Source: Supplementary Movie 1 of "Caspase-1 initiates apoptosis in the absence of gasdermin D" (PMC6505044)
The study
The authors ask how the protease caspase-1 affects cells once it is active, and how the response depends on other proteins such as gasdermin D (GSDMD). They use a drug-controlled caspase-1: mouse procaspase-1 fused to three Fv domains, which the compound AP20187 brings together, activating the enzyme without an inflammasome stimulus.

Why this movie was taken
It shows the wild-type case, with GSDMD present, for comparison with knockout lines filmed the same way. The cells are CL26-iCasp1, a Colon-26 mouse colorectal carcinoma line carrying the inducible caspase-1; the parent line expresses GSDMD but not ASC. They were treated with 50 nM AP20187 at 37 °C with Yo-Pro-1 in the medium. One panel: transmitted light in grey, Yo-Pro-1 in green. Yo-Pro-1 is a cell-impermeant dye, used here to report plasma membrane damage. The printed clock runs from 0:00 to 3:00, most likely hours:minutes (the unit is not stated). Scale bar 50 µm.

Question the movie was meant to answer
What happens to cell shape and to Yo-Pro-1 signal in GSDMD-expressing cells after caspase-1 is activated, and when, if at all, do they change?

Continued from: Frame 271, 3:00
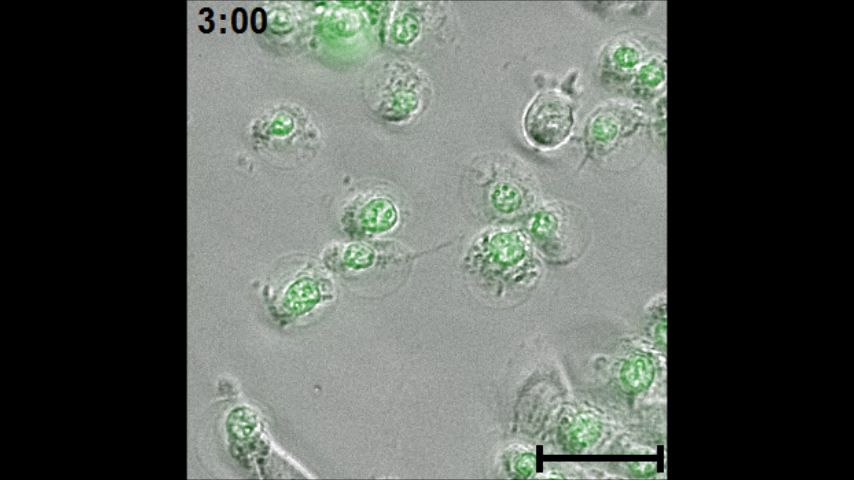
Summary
AP20187 should cluster the Fv-tagged procaspase-1 so that it activates itself. From other work, active caspase-1 frees the GSDMD N-terminal fragment, which forms plasma-membrane pores. At 0:00 the cells are mostly adherent, many spindle-shaped or spread, and exclude Yo-Pro-1. By 0:05 most are rounding and admitting dye, which stains nuclei and cytoplasm more strongly by 0:15. Cells then lose volume control: between 0:25 and 0:50 membrane balloons away from organelle-rich cores. Cytoplasmic dye fades while nuclear dye stays, probably because RNA is diluted, lost or degraded while chromatin is held. Responses are staggered: the oval cell draws in its edge by 0:25, gains nuclear dye by 0:35 and is fully stained by 0:50. From about 1:00 the permeabilised cells are largely passive, with whole, slowly condensing nuclei inside swollen envelopes. A few cells never visibly stain while in view: the fringed cell, refractile and reshaping to 3:00; a cell at the top edge that blebs, rounds, then extends a process from about 1:00; and the ragged cell, which keeps a thin, spread margin. A dye-free sheet, probably from a living neighbour, also advances at lower left from about 1:45.

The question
The movie answers the descriptive question clearly. Most GSDMD-available cells round and take up Yo-Pro-1 between 0:00 and 0:05 (minutes, if the clock is hours:minutes), and the dye brightens by 0:15. Ballooning follows, plain at 0:50 and persisting to 3:00. A minority lag, as the oval cell shows, and a few exclude dye throughout. The mechanism needs the companion movies. Gsdmd-knockout cells given the same drug first bleb, from about 0:15, and take up dye only from about 0:35–0:40; in Gsdmd/Gsdme double-knockout cells blebbing occurs but no new staining is seen by 3:00. The fast dye entry here is therefore GSDMD-dependent in this comparison. No untreated cells are shown, so this cannot itself prove that caspase-1 is required. Yo-Pro-1 can pass GSDMD pores, so its entry does not prove rupture, and five-minute sampling cannot time the onset precisely.

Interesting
First, some cells retract early, exclude dye and later extend again, most clearly the fringed and top-edge cells. They may have little active caspase-1 or GSDMD, repair their pores, or, for the fringed cell, be dying slowly without lysis. I am confident of the dye exclusion and reshaping, less of survival. Longer filming with caspase-1 and ESCRT-III reporters, then regrowth, would test this.

Second, several cells retract before detectable dye entry, most clearly the oval cell and the forked process. In macrophages, ion influx and swelling precede entry of dyes of 400–600 Da (PMC6294780); caspase cleavage of adhesion or cytoskeletal proteins could also act. Confidence is moderate, since weak staining could be missed. Faster imaging with calcium and actin reporters, in GSDMD-knockout cells too, would separate these.

Third, ballooned envelopes persist for about two hours around whole nuclei. In other cells, pyroptotic corpses release soluble proteins but retain organelles (PMC10611922), so membranes may stay largely continuous or be torn invisibly; I am confident of the persistence, not of integrity. Graded fluorescent dextrans, LDH release and loss of NINJ1, which drives rupture in other cells, would help decide.

